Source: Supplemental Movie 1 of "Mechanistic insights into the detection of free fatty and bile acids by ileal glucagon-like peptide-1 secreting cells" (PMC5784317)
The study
The authors grow organoids from the distal small intestine (ileum) of transgenic mice whose hormone-secreting L-cells carry a fluorescent sensor, and use them to study L-cell electrical activity, calcium, cAMP and GLP-1 secretion in response to fatty acid and bile acid receptor agonists.

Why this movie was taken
It is part of the basic description of the organoid lines, before any drug is tested. Live ileal organoids are filmed by time-lapse, apparently in an Incucyte Zoom imaging system. Top panel: brightfield. Bottom panel: green fluorescence of the same field. The line is most likely Glu-Epac2camps, as in the matching figure, but the caption does not say so. In that line the green marks cells expressing the cAMP sensor Epac2camps under the proglucagon promoter (L-cells); here it serves as a cell label, not a cAMP readout. The paper does not say what the broad green signal in the organoid centres is. Frame interval, total duration and scale are not given.

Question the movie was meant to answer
How does organoid morphology behave over time in culture, and where are the fluorescently labelled cells?

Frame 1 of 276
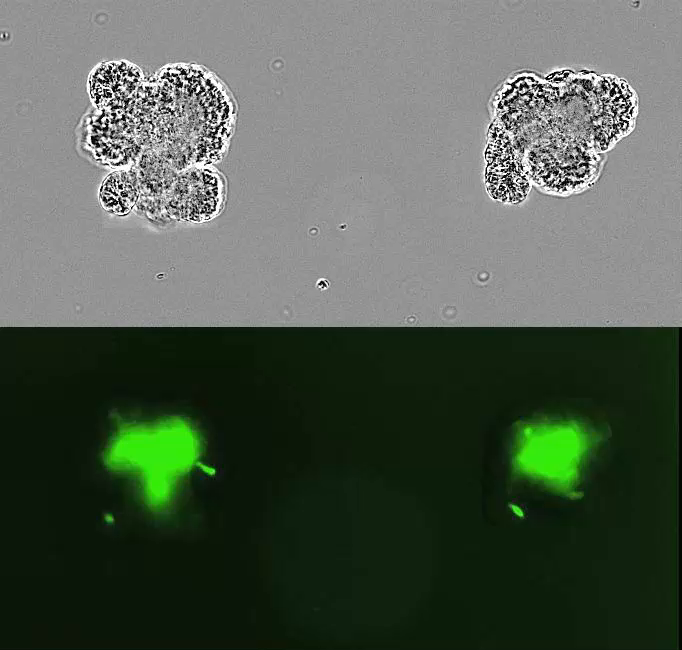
These two ileal organoids are closed epithelial sacs that rebuild much of the gut lining in a dish. In such cultures, the outward buds act as crypts: stem cells, nursed by Paneth cells, divide there and send daughters toward the central body, where mature cells are eventually shed into the enclosed lumen. A small minority become L-cells, enteroendocrine cells that typically reach the lumen with a thin apical tip to sense nutrients and bile acids, and release GLP-1 from their base. No drug is given here; the movie follows how the tissue reshapes itself and where its L-cells sit.

Both organoids are already mature enough to have budded, each with several rounded lobes around a hazier centre. If this is the Epac2camps line, the few discrete bright cells are L-cells, scattered singly in the outer epithelium, including one in a small bud of each organoid. The one in the large lobe of the left-hand organoid has a broad end at the periphery and a narrow process pointing inward, fitting basal body and apical tip.

The broad central signal has no cell outlines and fills the lumen region, so it is probably autofluorescent shed, dying cells and mucus rather than massed L-cells, though reporter released from dead L-cells could contribute.

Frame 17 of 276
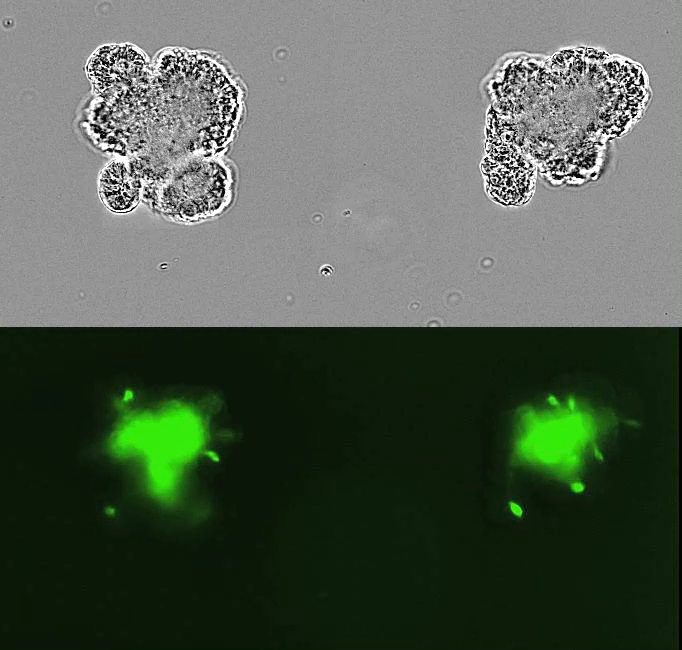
Both organoids are still growing and remodelling, probably through proliferation in the crypt-like buds. The left-hand body has broadened and its lower large lobe has rounded out around a hazier centre, while the long side bud of the right-hand organoid has thickened. Each exposure is held for six frames, so only two new time points have passed. Nearly all of the enlargement, 15% of outline area on the left and 20% on the right, comes at the first of them.

More L-cells are now in view: one in the upper small bud on the left, and several around the upper and outer margin of the right-hand organoid. They appear at that same time point in both organoids, and a dim smear at the right-hand organoid's lower edge sharpens into a bright cell. Background specks stay equally sharp, so the organoids more likely settled, turned or spread in their gel than the microscope refocused. Many of these cells were therefore probably already labelled but out of plane, though some new proglucagon expression cannot be excluded. The first note's count was thus a minimum.

The L-cells already seen in the small buds persist, and the one in the large left lobe now looks shorter and bent, consistent with tilting or deformation in moving epithelium. The central signal remains confined to the interior, still fitting luminal material.

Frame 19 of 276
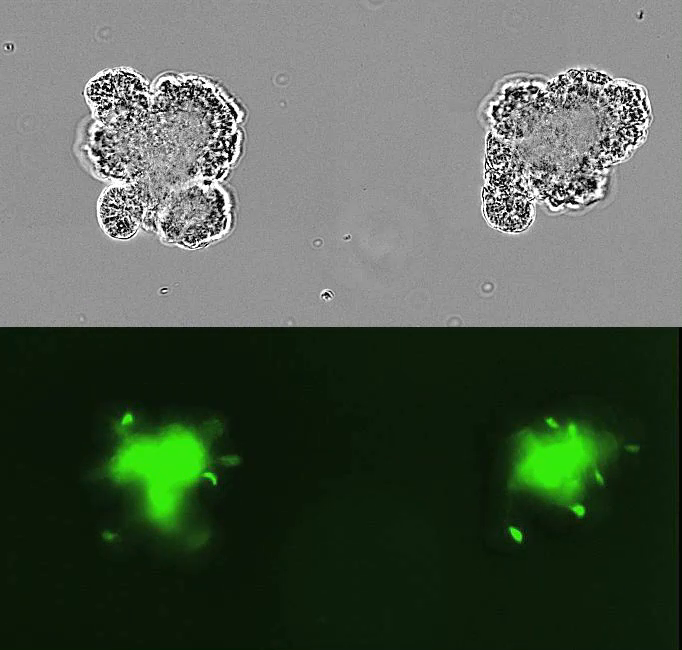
Individual L-cells are changing shape within an epithelium whose overall architecture is holding: one new time point separates these frames, and the lobes, buds and central signal are nearly unchanged. Both organoids moved together with the surrounding specks, so that displacement is a field shift, not migration.

The L-cell in the outer wall of the left-hand main body has gone from a short wedge to a thin, curved crescent, its inner end still directed toward the centre. Crowding or shearing by neighbouring cells probably bends it while it stays anchored in the wall, although a turn in its viewing angle could look similar.

Just above it, a formerly faint L-cell now stands out, elongated across the wall as expected for a cell spanning base to lumen. The outermost L-cell on the right-hand organoid has also sharpened. Both improve together, which favours a change of view over two cells switching on proglucagon at once; but the background specks are no sharper than before, so tilting of the walls into the plane, or continued reporter build-up, remains possible.

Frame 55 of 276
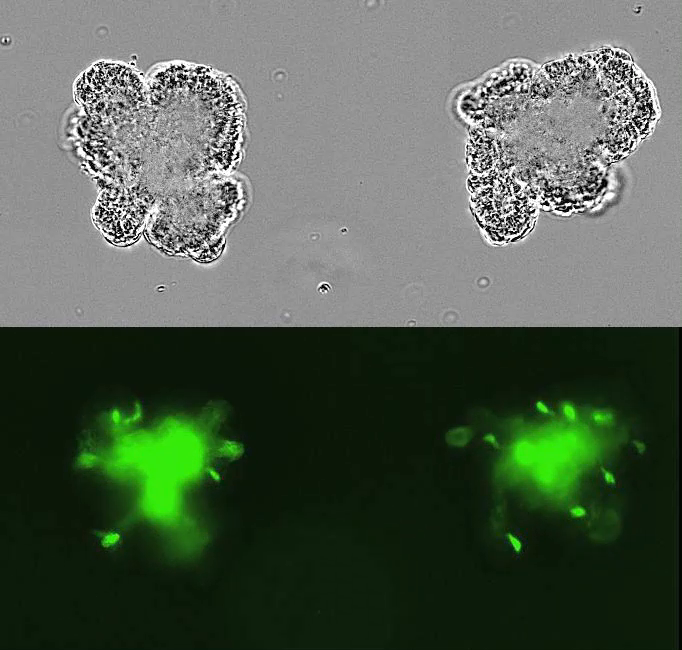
The crypt-like buds are still adding tissue, so both organoids enlarge while keeping their closed, lobed plan. In the right-hand organoid the upper inner lobe pushes outward and the long side bud widens; in the left-hand one the large lower lobe grows and raises a small secondary bulge at its tip. Proliferation probably drives this, though luminal swelling could add to it.

More labelled L-cells are visible. In the upper left bud, a second one brightens progressively beside a neighbour that stays visible throughout. That gradual rise fits a maturing L-cell switching on proglucagon and accumulating sensor better than a focus jump, but local movement into focus remains possible. The dim rings at the edge of the right-hand organoid coincide with blurred lobes, so they are probably defocused L-cells.

The crescent-shaped L-cell soon straightened without leaving its wall, supporting reversible deformation or tilting. Faint central signal also reaches into the left-hand lower lobe, consistent with a connected lumen.

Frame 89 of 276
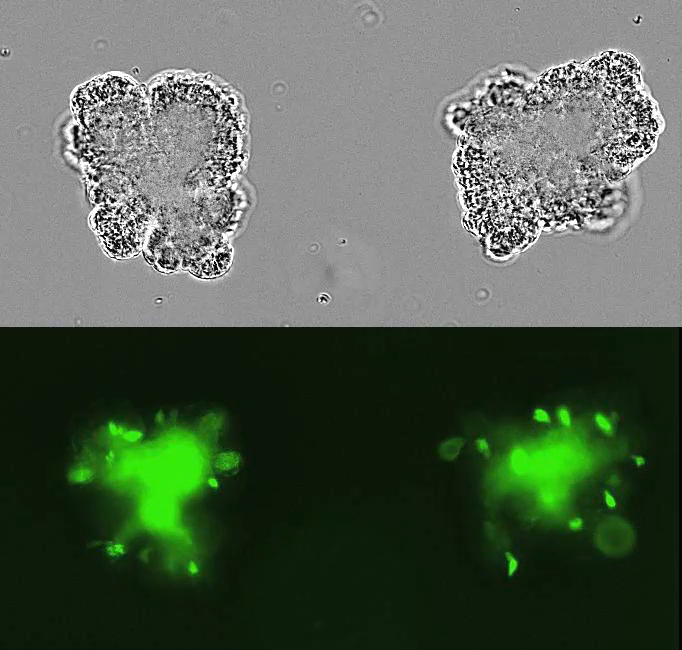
The left-hand organoid is making new crypt-like buds within an older lobe: the bulge at the tip of its large lower lobe has grown and a cleft now separates it from a second small bulge. Locally concentrated proliferation and epithelial folding probably drive this. A labelled L-cell brightens gradually near that cleft and persists. Reporter build-up in a differentiating cell is plausible, but tissue folding could also have brought an existing L-cell into focus.

The right-hand organoid is instead absorbing a bud: its long side bud broadens at the base until the groove beside the main body almost disappears, leaving a short tip. Growth or luminal widening could do this. The dim ring in its blurred lower lobe swells into a disc, probably an L-cell carried further from focus rather than enlarging.

In the upper left bud, the long bent L-cell becomes short and plump, through contraction or tilting. The one in the lower small bud turns patchy; overlying granular cells could scatter its light, though damage is possible.

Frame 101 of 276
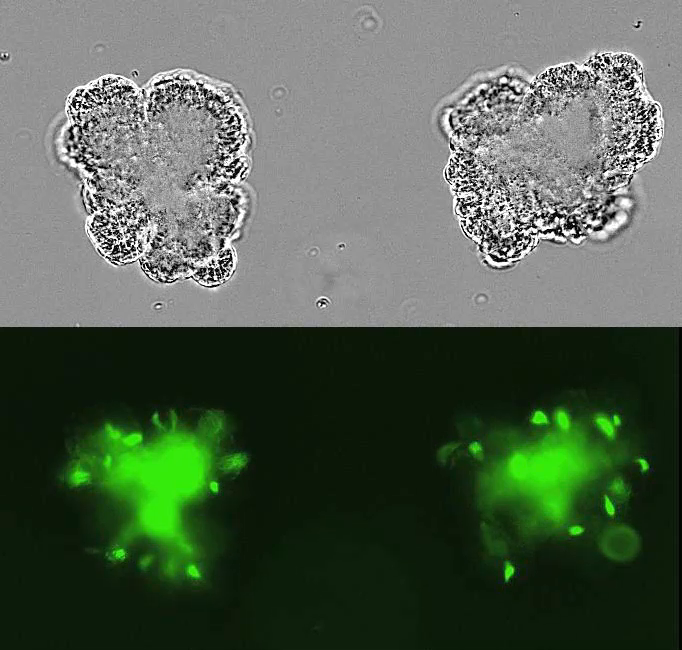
Both organoids keep subdividing their outer epithelium into lobes, probably as crypt-like domains grow and fold at different rates; their outlines gain about 6% (left) and 8% (right) in area. On the left, the tip bulge of the lower lobe separates further from its broadening neighbour, and an inward crease above that lobe marks it off from the main body. On the right, a deeper groove separates the upper inner lobe from the rounded lobe beside it, while the side bud broadens further into the body and the outer wall becomes scalloped.

The L-cells stay in the epithelium as it reshapes. At the upper outer margin of the right-hand organoid, a small one that began as a faint nub becomes distinct beside an established elongated L-cell; the outermost one becomes a crescent, and a diffuse patch in the outer wall strengthens. On the left, two narrow L-cells in the upper wall go from faint to clear. With only two new time points, each held for six frames, the stepwise look says nothing about speed. Tissue turning the cells into the plane and reporter build-up in maturing L-cells both remain possible. The large dim ring moves outward with its blurred lobe, supporting a defocused cell.

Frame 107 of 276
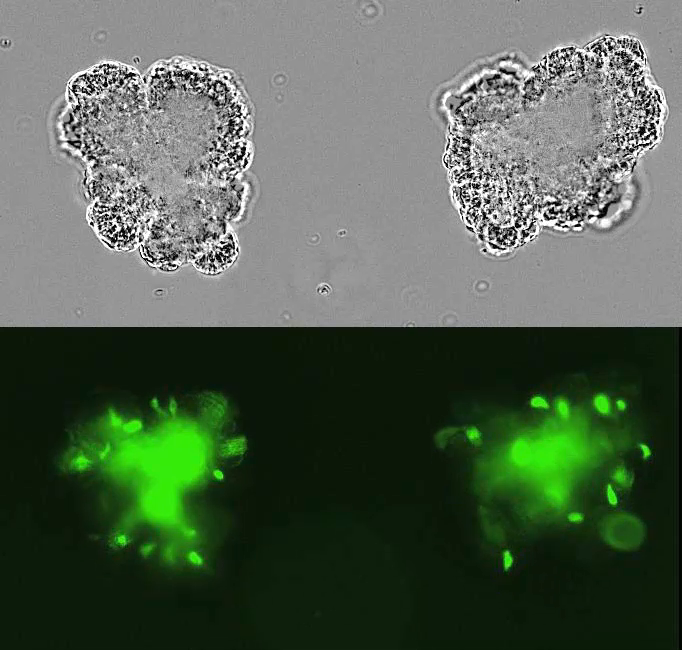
The epithelium remodels a little between two time points, and the L-cells stay seated in it. The right-hand outline gains about 4% in area while the left-hand one holds. On the right, the lower edge rounds out from small knobs into a smoother lobe. Cell addition or luminal filling could stretch the wall this way, but the background specks soften slightly too, so part of the smoothing may come from focus. The large dim ring in the neighbouring blurred lobe becomes oval without getting larger on average, which fits a defocused L-cell rather than a growing one.

At that organoid's upper outer margin, the long L-cell now looks rounder, and a clear gap separates it from its small neighbour. Both were already present, so this is not a division; the wall between them probably turned or spread, showing the long cell more end-on.

On the left, the diffuse patch in the outer wall becomes a striped block. Overlying columnar cells probably break up light from an out-of-focus L-cell, so the stripes need not be structures inside it. The central signal keeps its extent, with no visible discharge of luminal contents.

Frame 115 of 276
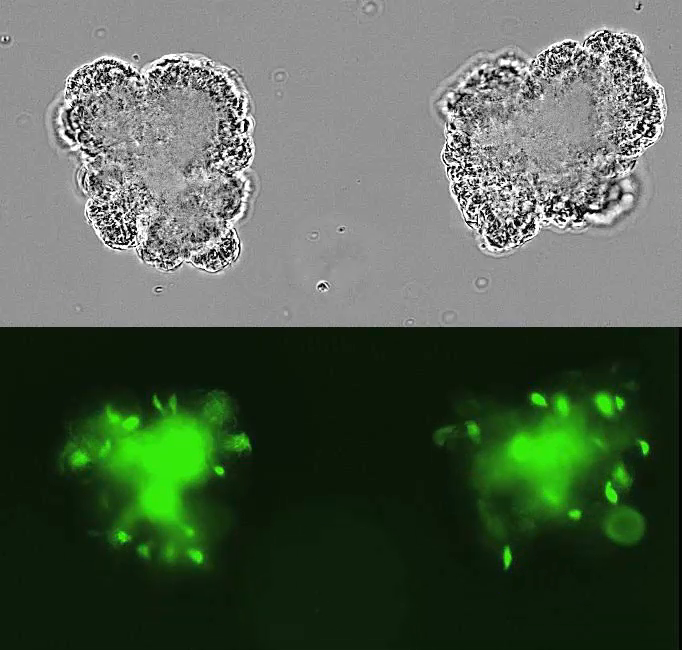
The epithelium is flexing around its L-cells rather than gaining or losing any: the lobes keep their plan across two new time points, and each established L-cell can still be found in its wall. At the right-hand organoid's upper outer margin, the gap between the rounded L-cell and its small neighbour has nearly closed, so the earlier separation was probably reversible bending or turning of the wall. The L-cell at the lower edge narrows from a knobbed block to a slender spindle, and one in the outer wall bends, consistent with crowding by neighbouring cells or a changed viewing angle.

The large oval disc becomes round again at the same average size, so the defocused L-cell behind it has not visibly changed depth. On the left, the striped block loses its regular bars and gains a bright, pointed outer end, supporting light broken up by overlying epithelium. Over the right-hand centre, a round bright spot keeps its compact outline against the broad luminal signal. It is probably an L-cell in a wall facing or lying behind the lumen, seen through it, although a clump of luminal material could look similar. No discharge of luminal contents is visible.

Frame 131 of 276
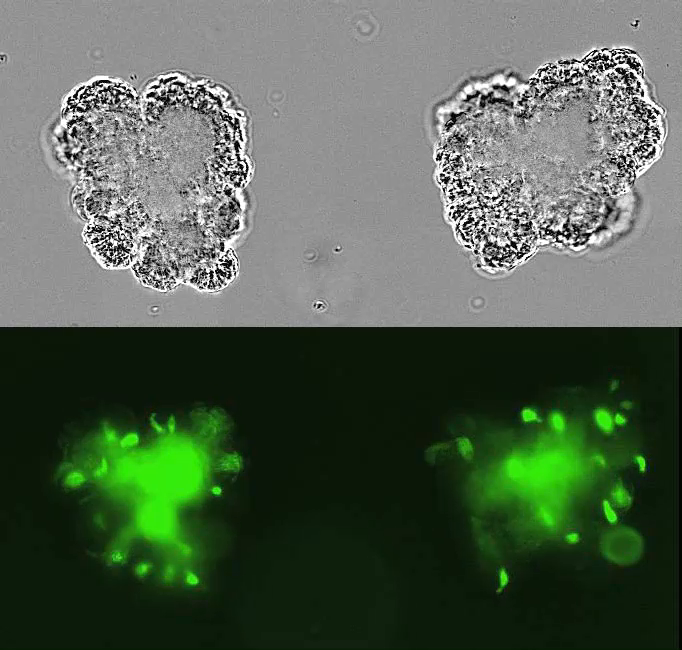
The L-cells are bending and changing outline within an epithelium that keeps its lobed plan and goes on enlarging slowly, mostly on the right, where the lower body broadens, probably through growth or unfolding. Only two new time points fall in this interval, so its quiet stretches carry no information about pace.

On the left, one narrow L-cell in the upper wall curls into a hook while its neighbour stays nearly straight, which suggests local crowding or tilting. In the right-hand organoid's lowest lobe, the spindle-shaped L-cell becomes bent, with its bulk inward and a thin tail toward the basal edge. Ileal enteroendocrine cells can carry long basal processes (PMC3935946), so the tail may be one, though an obliquely viewed cell edge is possible.

In the left-hand outer wall, just above the lower lobe, a shallow bulge begins to stand out from the scalloped edge, perhaps a new crypt-like bud. The small lower-left buds now show spoke-like texture, fitting columnar cells arranged around a narrow crypt lumen. Two faint spots at the right-hand upper outer margin are probably L-cells nearing focus; new proglucagon expression is less certain.

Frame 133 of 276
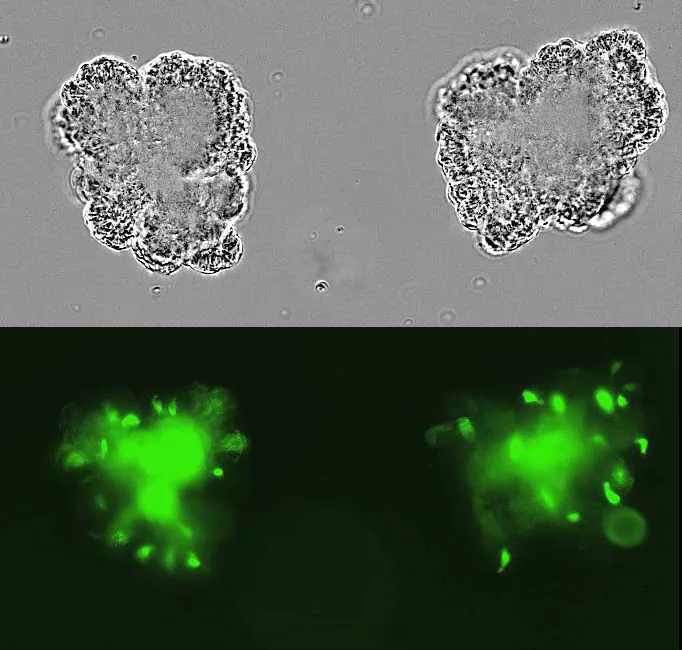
The left-hand outer wall is rounding up into a small bulge just above the lower lobe, as expected where a new crypt-like bud starts, although one time point is too little to show that it will last. The shift of both organoids together with the nearby specks is a field shift rather than migration. The lobes, the L-cells and the extent of the central signal are otherwise retained.

The inward crease between the left-hand main body and the side of the lower lobe stands out more sharply. The fold was already discernible earlier, so it is probably better seen now rather than newly formed. The hooked L-cell in the upper wall becomes shorter and straighter, so its curl was probably a passing bend or tilt. The patchy L-cell in the left side wall resolves into a slim spindle, consistent with a cell spanning the epithelium.

On the right, the outer-wall L-cell bends more and the outermost one becomes more angular, through local crowding or tilting. The lowest L-cell keeps its thin outward tail, which modestly supports a basal process.

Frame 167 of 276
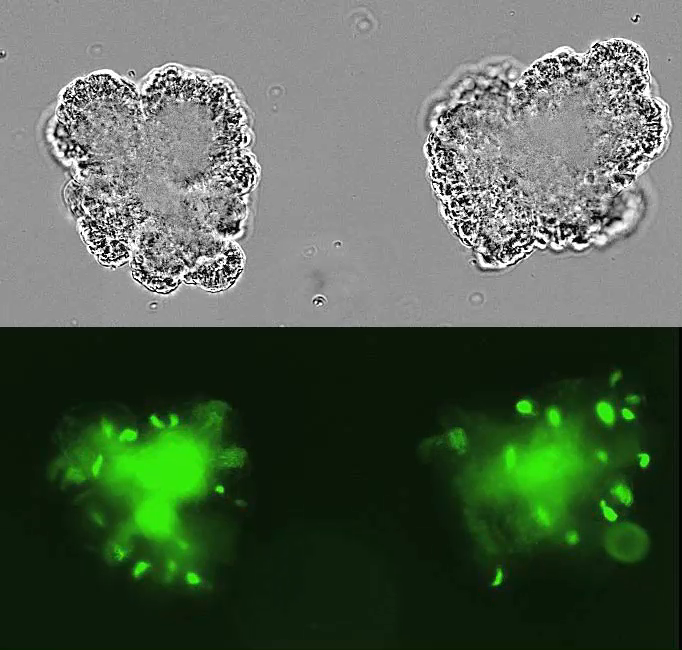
Both organoids are still adding tissue, the left gaining about 6% and the right 8% in outline area over five new time points. On the left, the two bulges at the lower pole become rounder and the notches around them deepen, as expected if proliferation and folding are carving out separate crypts. In the left-hand outer wall, the recent bulge grows into a small dome packed with cells, and a dim spot then appears inside it, beside an established L-cell. It could be early proglucagon expression, a cell nearing focus, or autofluorescence. The right-hand body widens and smooths, and the groove beside its lowest lobe becomes harder to see, through growth, luminal filling or focus.

The L-cells stay in the epithelium. The lowest right-hand one becomes a smooth crescent without a distinct tail, so the basal process suggested earlier is less certain than a bent or tilted cell body. A wedge-shaped L-cell along that organoid's upper wall rounds up, and the two faint spots at the upper outer margin persist, supporting their being L-cells.

The luminal signal stays contained, but on the right its brightest core shrinks by about a fifth while the interior broadens, as if its contents were being diluted, dispersed or carried out of focus.

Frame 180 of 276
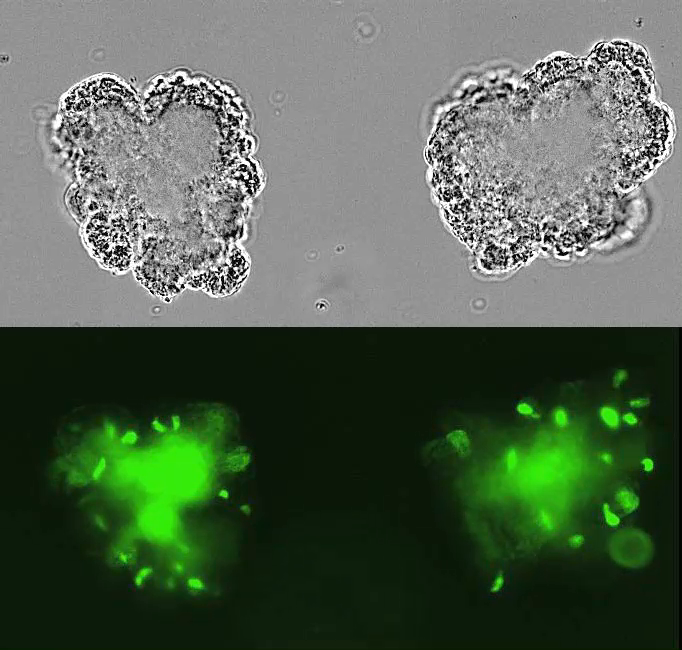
The small dome in the left-hand outer wall is probably gaining a new L-cell: its dim spot roughly doubles in brightness over two new time points and becomes a clearer small cell, while the established neighbour stays bright. That rules against plain autofluorescence. Reporter build-up in a differentiating cell is the likelier reading, though a cell moving gradually into focus could also brighten this way.

Elsewhere the organoids hold their closed, lobed plan while individual L-cells change shape within the wall. In the right-hand organoid, the L-cell in the upper wall that had rounded up now shows a short, thin tail running sideways and slightly inward; it is present at both time points, so it may be a real process or the cell's narrow apical end seen obliquely. The outermost L-cell curls into a comma, and the one lower in the outer wall becomes club-shaped with a narrow neck, probably through crowding or tilting.

The cleft between the left-hand upper lobes sharpens, and the right-hand lowest lobe again stands out as a small round bud. Its outline can be followed from one time point to the next, so its fading was probably optical rather than absorption.

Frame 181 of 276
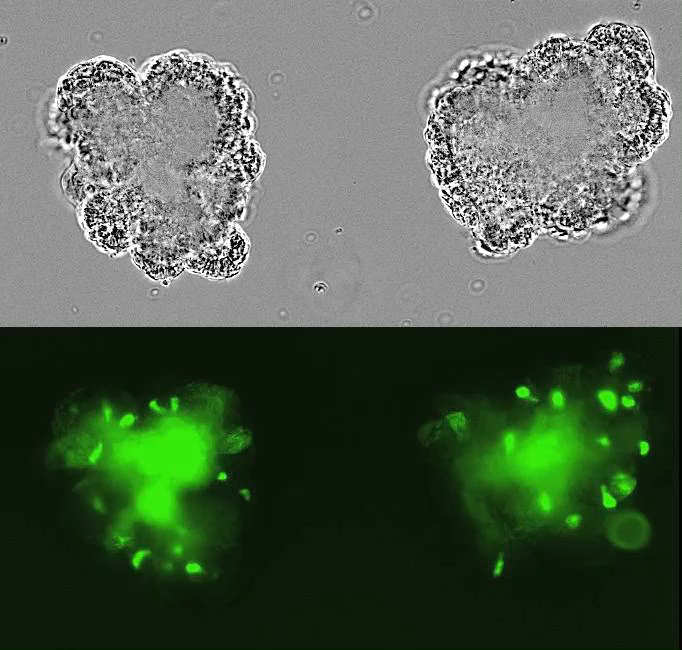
The epithelium remodels little over this one time point: the left-hand outline gains about 2% in area and the right-hand one none. Both organoids and the surrounding specks move together, a field shift rather than migration, and the specks sharpen slightly, so some refocusing contributes. The lobes, the established L-cells and the luminal signal all persist, with no discharge of luminal contents. The new small L-cell in the left-hand outer-wall dome brightens a little further, continuing its steady rise.

The modest changes in L-cell outline are probably different views of the same cells with some true bending. In the left-hand lower lobe, the L-cell near the side bud goes from an uneven body to a smoother crescent. In the right-hand organoid, the outermost L-cell loses its comma shape and becomes compact, and the lowest one narrows to a thin, segmented spindle. The time between exposures is unknown, so the comma could have been a real, passing bend as well as a tilt. The upper-wall L-cell's tail is fainter but still detectable, so a real process remains possible.

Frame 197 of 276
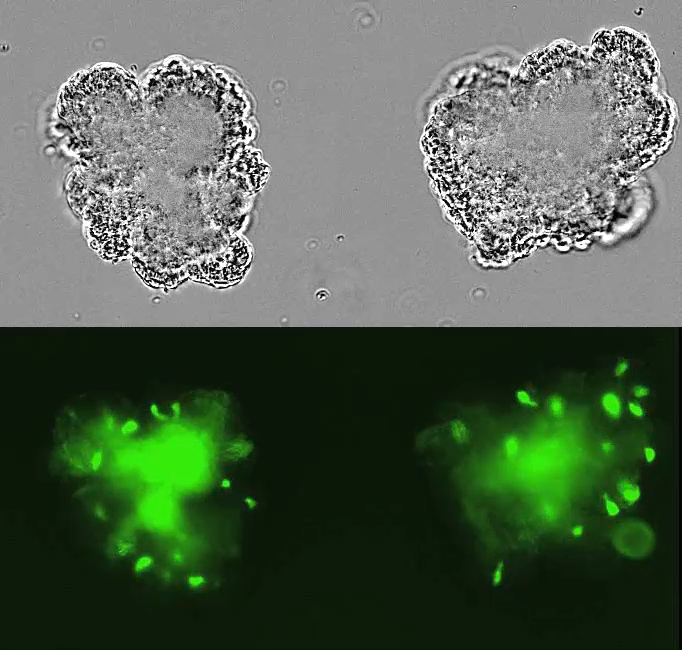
The dome in the left-hand outer wall keeps its new L-cell, which brightens through both time points of this interval while the focus first softens and then recovers, as the background specks and the large defocused disc show. A steady rise that ignores those swings supports reporter build-up over refocusing. Both organoids also go on enlarging, by about 2% (left) and 5% (right) in area.

Much of the other change fits a slightly different optical slice through flexing walls. At the second time point, L-cells over the right-hand centre blur and the innermost lower one fades into the luminal signal, while the diffuse patch in the outer wall condenses into a bright body, supporting a previously defocused L-cell, and its club-shaped neighbour stays distinct.

The upper-wall L-cell sharpens with its tapered tail continuous with the body, so a genuine process, or a narrow end seen obliquely, is now likelier than blur. On the left, the lower-lobe crescent becomes plump and one upper-wall L-cell hooks again, consistent with reversible bending or tilting.

The right-hand lowest bud loses part of its round outline, and the lower left bud blends with the side bud above; these borders have varied with focus before, so fusion is not established.

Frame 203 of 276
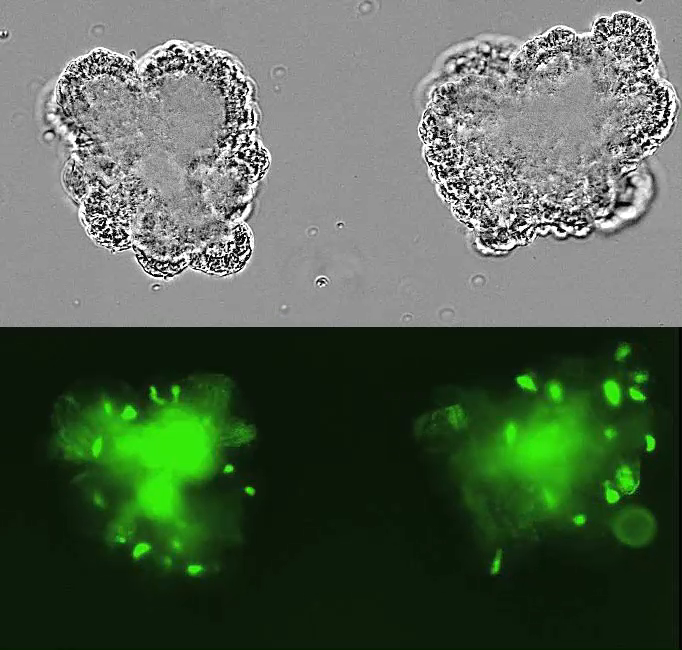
The L-cells hold their places in the wall while both organoids keep growing at their usual slow pace, about 2% in area over this one time point. The two organoids and the surrounding specks move together, so the displacement is a field shift. The specks are only slightly sharper, so the new L-cell outlines owe more to walls bending and tilting than to a large refocus.

The view helps with L-cell anatomy. In the left-hand upper wall, one L-cell now shows a rounded outer head and a thin stalk pointing toward the lumen, fitting a basal cell body with a narrow apical process; its hooked neighbour appears kinked. On the right, the upper-wall L-cell broadens into a wedge that still tapers to a narrow end, so an obliquely seen apical tip is as plausible as a separate process. The bright body in the outer wall spreads back into a mottled patch, while the club-shaped L-cell beside it remains a separate body. The new L-cell in the left-hand outer-wall dome is now nearly as bright as its neighbour.

A notch again separates the lower left bud from the side bud above, so their apparent blending was probably optical, not fusion. The luminal signal stays contained.

